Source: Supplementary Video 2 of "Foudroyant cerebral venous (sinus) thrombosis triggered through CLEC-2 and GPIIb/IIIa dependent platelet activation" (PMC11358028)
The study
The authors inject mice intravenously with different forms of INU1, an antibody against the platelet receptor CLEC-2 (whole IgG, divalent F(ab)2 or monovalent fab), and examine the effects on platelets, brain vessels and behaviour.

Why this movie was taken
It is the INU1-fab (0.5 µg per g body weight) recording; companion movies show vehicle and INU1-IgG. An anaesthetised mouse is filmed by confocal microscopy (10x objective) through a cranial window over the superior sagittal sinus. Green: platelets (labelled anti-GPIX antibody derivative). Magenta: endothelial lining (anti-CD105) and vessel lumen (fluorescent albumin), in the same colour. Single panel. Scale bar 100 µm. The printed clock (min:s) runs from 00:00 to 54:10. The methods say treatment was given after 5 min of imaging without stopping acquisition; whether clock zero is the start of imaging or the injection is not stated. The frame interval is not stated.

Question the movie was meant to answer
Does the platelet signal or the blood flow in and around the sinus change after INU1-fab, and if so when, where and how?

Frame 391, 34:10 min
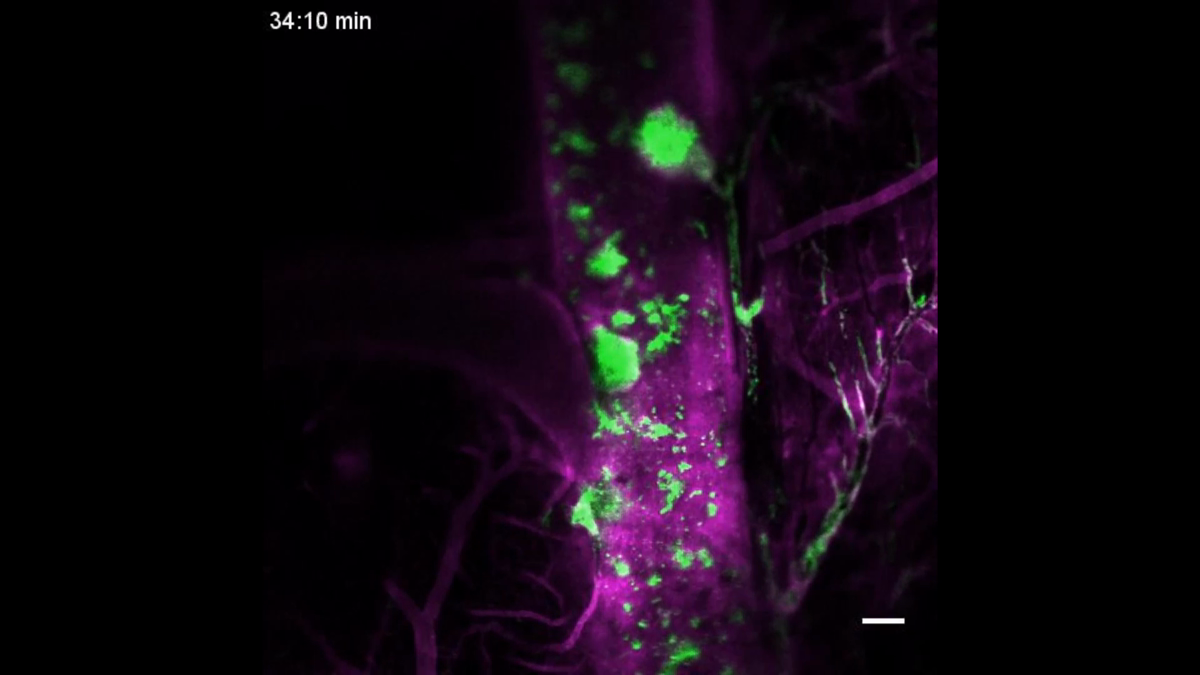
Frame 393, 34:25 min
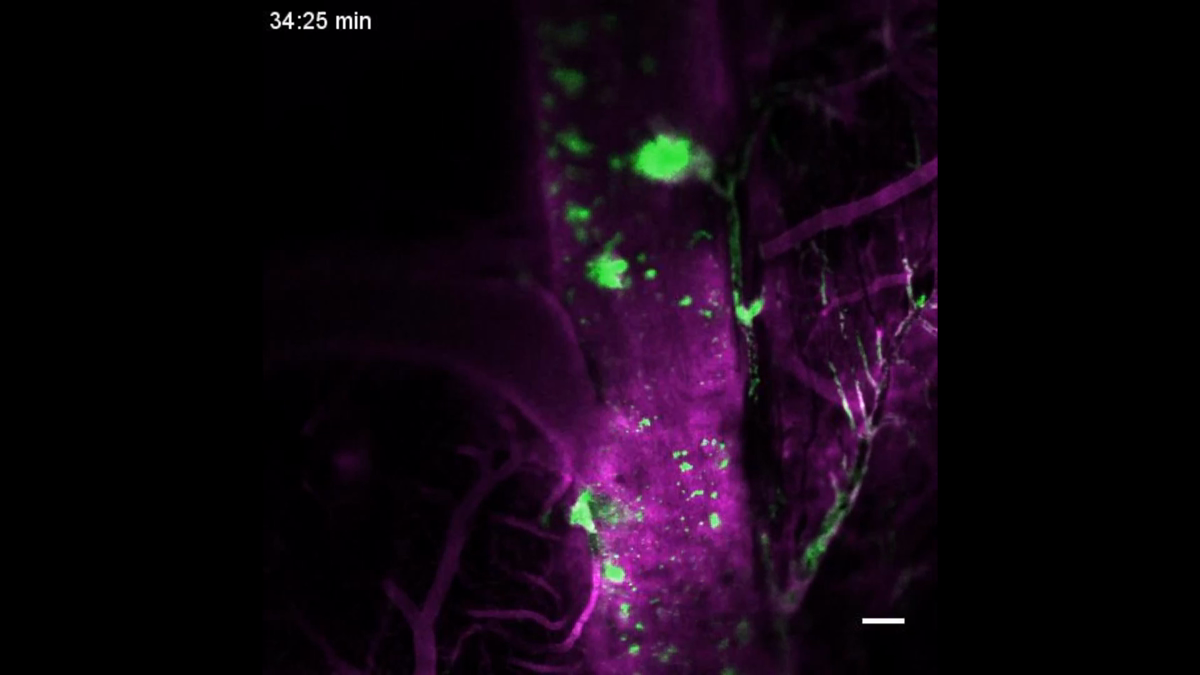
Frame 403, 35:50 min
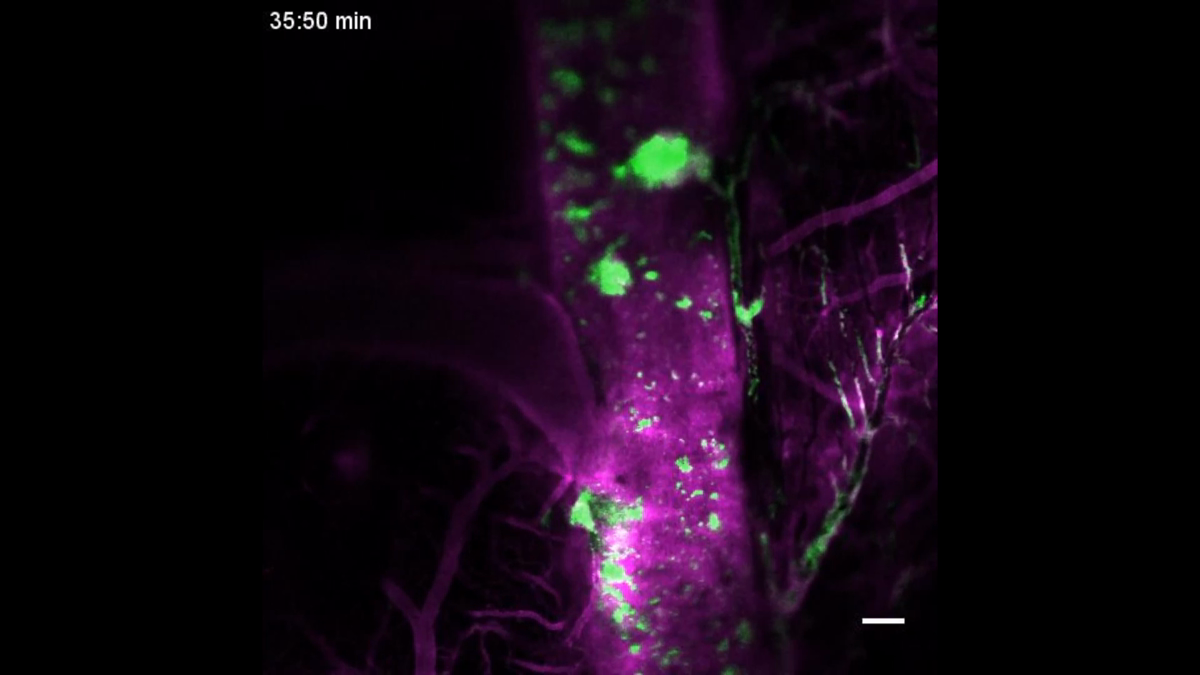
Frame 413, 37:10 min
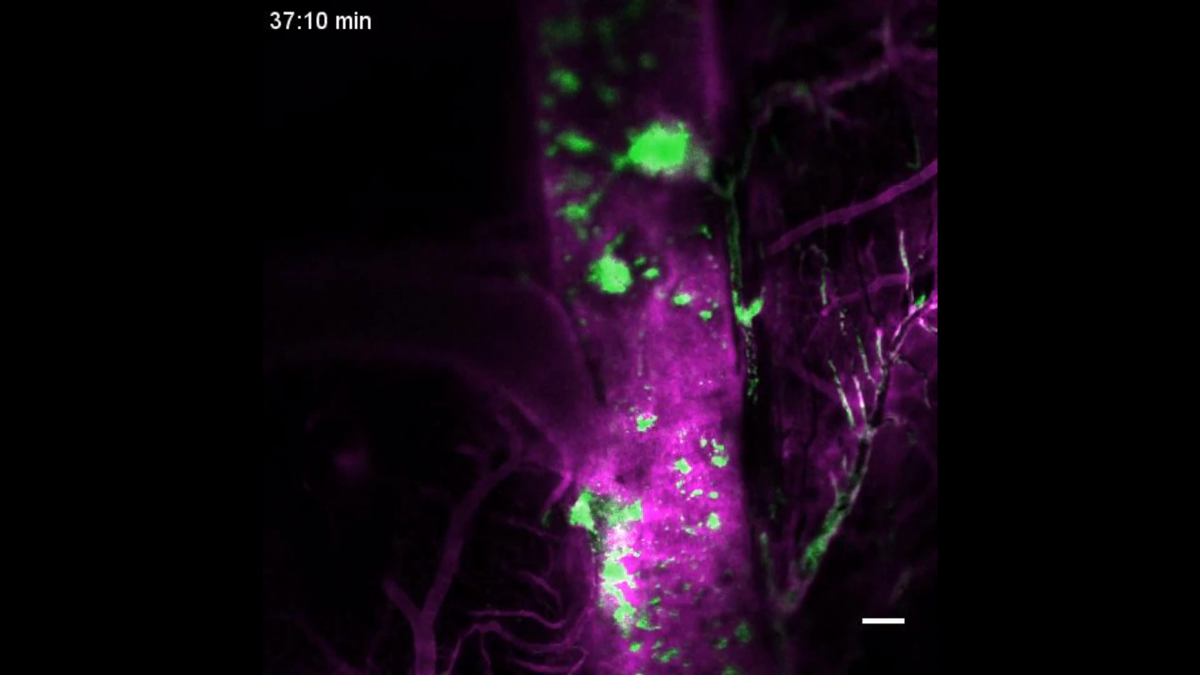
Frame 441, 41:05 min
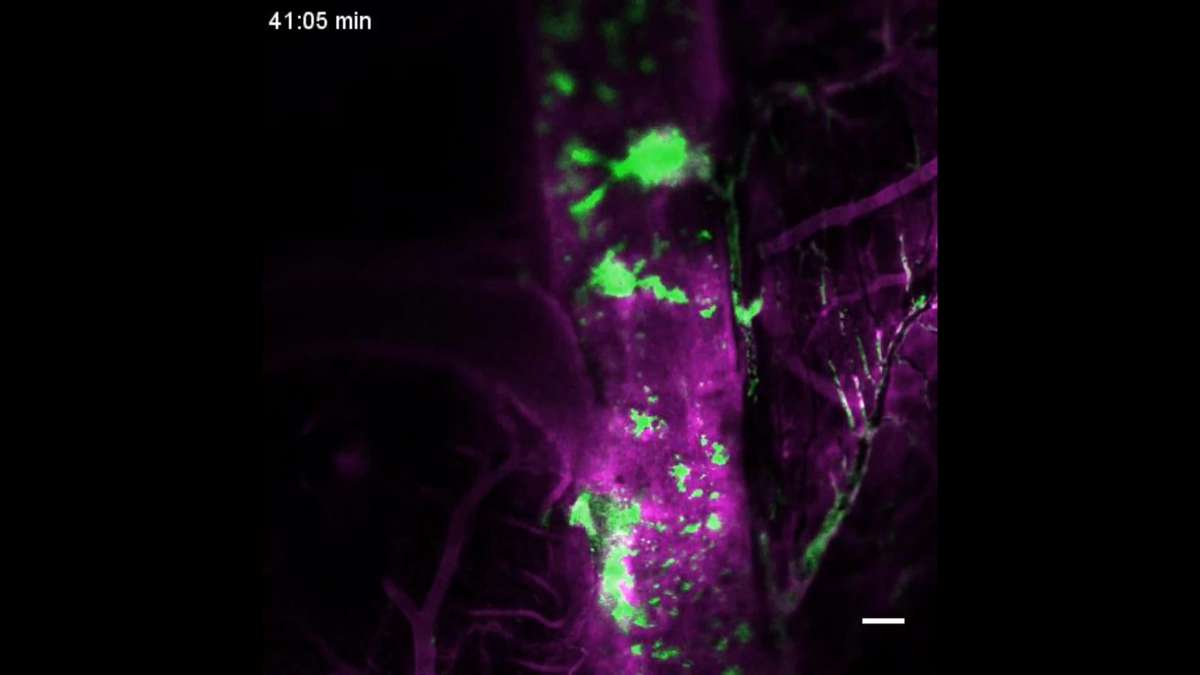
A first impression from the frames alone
Drag on the thrombi alternates: abrupt plug lurches toward the confluence accompany albumin drops, and slow retreats accompany albumin brightening. Frames and notes: the plug jumps toward the confluence at about 34:25, 41:05 and 45:40–46:05. Albumin beside the thrombus (34:15) or along the sinus (the later two) falls near each jump. Between jumps albumin brightens (35:30–37:10, 43:45–45:15) and the plug creeps back. Vessels outside the sinus and small neighbouring clusters stay put, which argues against tissue drift. Before the first lurch, a platelet string also slid away from the confluence (30:50–32:10). A vein with steady one-way drainage should not push deposits in alternating directions. Inference: the partly obstructed sinus may switch between two flow states, or reverse as inflow finds another exit. Pressure could build behind growing thrombi and then release. The background does not mention this, and three events in one animal do not establish a rhythm.

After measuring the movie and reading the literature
Clots in brain vein lurch, flow may reverse
In one mouse with clots forming in the main vein on top of the brain, a platelet plug jerked one way three times and crept back twice, and indirect, partly conflicting clues suggest that blood may have changed direction when a large clot vanished, though flow itself was never measured.

In one mouse given INU1-fab, thrombi fill the superior sagittal sinus. A first reader saw a plug at a tributary mouth jump toward the side-vein confluence and creep back, with albumin dimming at jumps and brightening between. Flow direction was not recorded in this movie, so any reversal is inference.

The movement is real. The plug jumped in 3 of 3 events, by about 68, 43 and 58 µm, and retreated after 2 of 3, by about 45 and 20 µm, while the adjacent tributary moved at most one pixel (scale). After the third jump it did not return. Mid-sinus albumin fell at 3 of 3 jumps, but below the confluence at only 2 of 3. A second clot moved clearly with the plug at 2 of 3. Right-side vessels stayed constant in brightness, whereas two left feeding veins brightened at jumps one and three. Thus not everything but the plug stayed put.

A large mid-sinus thrombus vanished between 34:15 and 34:25, at the first jump. The other two had no visible loss, so pressure build-up and release is unsupported.

Retreats alone do not require reversal: an elastic plug in one-way flow recoils when flow slows. That fits everything after 34:20 well. Earlier footage fits it less well. Small clusters moved mostly away from the confluence in 6 of 6 windows before 34:20 and toward it in 3 of 3 jump windows. Deposits at 2 of 2 tributary mouths extended first away from and then toward the confluence. The relation between plug position and albumin changed sign, from about +0.6 or +0.7 to about -0.9.

Other measurements disagree. Plasma beside the plug before 34 minutes was brighter on the confluence side in 4 of 4 windows; the second clot gave the expected side in 2 of 4; the left tributary plume was brighter on the same side in 11 of 12 windows and never followed a reversal. One early window has mixed correlations. The windows were chosen after viewing, and the clues share clots.

I give one lasting direction change at 34:20 a probability of 0.5, and repeated switching 0.3. Two control movies contain no clots to test it.

The source passages and Fig. 2c report progressive thrombosis, not this motion; the figure's times disagree with the movie clock. Nearest opened papers describe no such swings. Line scans of labelled red cells in several fab mice would decide it.

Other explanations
A. One-way flow toward the confluence, varying in speed, with an elastic plug that stretches and recoils. For: explains 3 of 3 lurches, 2 of 2 retreats and r about -0.9 after 34:20 without any reversal; the V plume stays below its mouth. Against: upward cluster movement before 34:20 and the positive correlation there. Probability 0.3 for the whole movie; about 0.6 for the two retreats.
B. Removal of a blockage that reroutes inflow from the left side vein. For: the lost thrombus lay near the side-vein mouth, and both left feeding veins brightened at lurches 1 and 3. It could be the cause of a direction change or only of a local jet. Against: no such change at lurch 2. Not separable from the main explanation; about 0.15 as a purely local jet without a net change.
C. Tissue drift, stage or z-shift. For: a whole-field step at frames 256-257 shows such steps occur. Against: outside vessels stay within 1 px at lurches. Under 0.05.
D. Growth, tearing or rotation of the plug. For: area and shape change (2485 to about 4170 px at lurch 3). Against: both edges move together and a second clot moves at 2 of 3. Under 0.05 as main cause; a contribution is likely.
E. Anaesthesia, breathing or a failing circulation as the distant cause: no record, untested.

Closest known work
Nearest opened: PMC11358028 (source), same movie and same thrombosis, no flow direction or clot motion in the passages found. PMC11014502 (opened by keyword): venule occlusion in mouse spinal cord, vessels upstream of the clot; no reversal in the passages returned. Seen as abstracts only, not opened: PMC8301421 (rat sagittal sinus occlusion, rapid recruitment of bypass vessels), PMC10775362 (flow redistribution after vessel ablation), PMC12733998 (modelled outflow redistribution in vein thrombosis). Reversal in vessels upstream of an occluded venule is a lead from memory, not tested. Left as new, if right: seconds-scale swings of wall-attached thrombi inside the sinus, in 1 animal. Six searches gave no match.

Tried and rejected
Drift or focus shift as the cause: rejected. A single correlation over the movie: weak. A rhythm: three events, gaps 6.7 and 4.7 min, cannot show one. Pressure build-up and release: a visible loss at only 1 of 3 lurches, so not supported. V-tributary plume as a direction meter: did not flip, brighter below in 11 of 12 windows. Plug wake before 34 min: opposite to the expected side in 4 of 4 windows. Sinus width: left-wall edge was contaminated by clots, no conclusion. Two scripts failed and were rerun.

